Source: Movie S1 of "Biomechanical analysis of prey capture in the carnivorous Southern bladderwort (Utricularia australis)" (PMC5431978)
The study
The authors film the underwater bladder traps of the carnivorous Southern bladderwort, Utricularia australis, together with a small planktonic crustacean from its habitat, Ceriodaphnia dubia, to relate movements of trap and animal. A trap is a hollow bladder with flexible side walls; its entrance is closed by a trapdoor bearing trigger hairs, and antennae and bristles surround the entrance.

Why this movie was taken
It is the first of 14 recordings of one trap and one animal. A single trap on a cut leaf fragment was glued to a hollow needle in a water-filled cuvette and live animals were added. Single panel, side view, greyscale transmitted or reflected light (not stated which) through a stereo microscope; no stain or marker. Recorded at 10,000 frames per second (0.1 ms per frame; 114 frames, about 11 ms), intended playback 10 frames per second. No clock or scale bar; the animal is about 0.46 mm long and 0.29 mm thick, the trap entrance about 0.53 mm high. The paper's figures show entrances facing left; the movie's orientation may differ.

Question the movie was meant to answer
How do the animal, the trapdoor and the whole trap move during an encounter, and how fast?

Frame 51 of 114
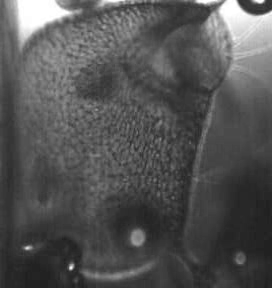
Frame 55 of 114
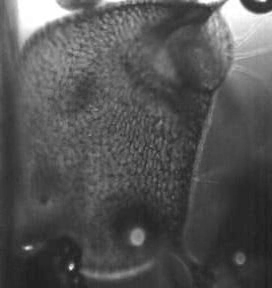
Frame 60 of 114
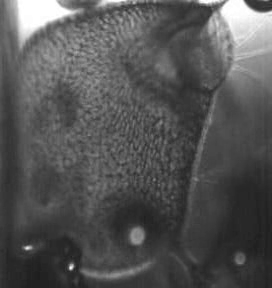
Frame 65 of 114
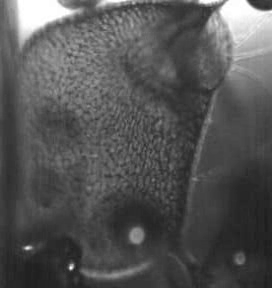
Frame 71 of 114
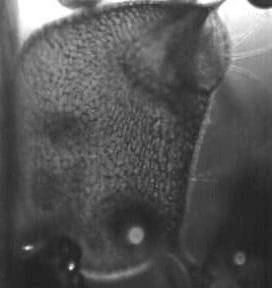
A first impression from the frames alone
The prey brakes short of the back wall, then loops while turning in a single sense. Frames show the animal's silhouette slowing from over 1 m/s to a near stop of its leading edge, with about 0.3 mm still clear in front of it. It then curves to the lower half, back slightly toward the entrance side and up again, while its long axis turns in the same sense throughout. Prey looping in suction swirl is known from U. inflata. Inference: the inflow rolls into a vortex inside the closed bladder, which dissipates prey momentum and holds the animal away from the door. The water is not visible, so a side-wall touch could contribute.

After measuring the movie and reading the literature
Captured water flea brakes, loops and turns inside
After being sucked into a bladderwort trap, the water flea brakes within about a millisecond, then makes a small loop near the back wall while its body turns a little over half a revolution one way; the paper already plots this path, and an earlier review describes looping, rotating prey in another bladderwort.

A bladderwort trap fires by opening its door and drawing in water with the prey. The first reader saw the water flea brake short of the back wall, then loop while turning one way, and inferred a vortex that brakes the prey and keeps it from the door.

What could not be tested comes first. No water is visible and there is one view, so neither the vortex nor a side-wall touch can be checked. The clearance claim came out against the reader: 0.3 mm remains only at about frame 53, when the animal is still moving. At its furthest, frames 59-62, its leading edge is about 0.08-0.13 mm from the outer trap outline, part of which is wall. A touch of the back wall is not excluded, though most braking is earlier.

The loop and turn are real in this event. Four settings give the same path: obliquely back, down the back wall, slightly toward the door, then up. Before firing the mask is empty. The heading swings about 275 degrees and the body axis 217 degrees by frame 93, mostly by frame 80. One 51-degree step falls where the outline is nearly round, so a roll out of plane is possible. Subtracting the jerk of the trap leaves the loop, which is only about 0.1 mm across.

Of five other movies, S13 repeats it: the body turns 260 degrees, smoothly, in the same sense relative to the door. Prey in S3 and S8, large for their entrances, do not turn. In air-filled S5 and S7 I could not follow the prey. The sense is therefore shared by 2 of 2 turning events, which chance would give half the time. In S7 the jet runs straight to the rear wall, which suggests, without proving, that standing water slows and turns the inflow in other traps.

The source paper already contains the finding. Fig. 2 draws the CE 01 path and its curl, Fig. S1 plots its speed rise and fall, and the text cites Movie S1 among looping events, although its event numbers disagree with the caption. The authors explain braking by collision with slower water and invoke swirls. They reject a role in retention, because ten captures without looping also held the prey. The nearest other paper, a 2015 review (PMC4717191), says prey often rotates and loops and suggests that trap shape sets the swirl direction.

What is left as new is a measured turning sense in two events. S4, S6 and S14 remain to be measured. Verdict: real but largely reported.

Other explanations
1. Contact with the back wall or its glands at f59-62 starts the turn (~20% as main cause, plausible contributor): for, the edge comes within ~0.08-0.13 mm of the outer outline and the path bends there; against, most braking happens earlier, at ~0.2 mm or more, and speed is kept along the wall. In S13 the turn begins well before the prey nears the back rim, which weakens it as a general cause.
2. Side-wall contact (cannot be excluded in one view; ~15% as contributor).
3. Spin set by off-centre entry and body shape rather than by a vortex: partly likely; PMC4717191 suggests body shape induces the rotation. Two events cannot separate this from flow.
4. Trap recoil mimicking the loop: rejected, the loop survives subtraction.
5. Active swimming: unlikely (<3%); the motion lasts ~4 ms, and the authors report prey motionless after capture.

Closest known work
PMC5431978 (source, opened): same movie, path, braking and fluid explanation; no turn angle or common sense given, and retention role rejected.
PMC4717191 (review, opened, passages): 'prey often rotates and loops inside the trap in a motion away from the entrance' (U. inflata, after Vincent et al. 2011), hypothesised for retention; threshold and lenticular trap shape proposed to dictate swirl direction, body shape to induce the rotation. Same phenomenon and same idea of a shape-set direction; differs in species and in not measuring the sense over several events in the passages read. This is the nearest known paper; what is left as new is only the measured sense in 2 U. australis events.
PMC5608911 (searched within): no match for swirl, loop, vortex, rotat.

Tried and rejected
Trap recoil as the source of the loop: subtracted, loop remains; different wall patches change it by only 1-4 px because the wall bulges. Compression keyframes every 12 frames: too brief to matter. Centroid peak at f49-50: segmentation artefact. First two S13 masks merged the prey with the dark stripe or cut the body; their 223 deg is replaced by the clean 260 deg of a check, whose outlines match the body. S4, S6 and S14, the other looping events, were not opened because the five-movie limit was used.

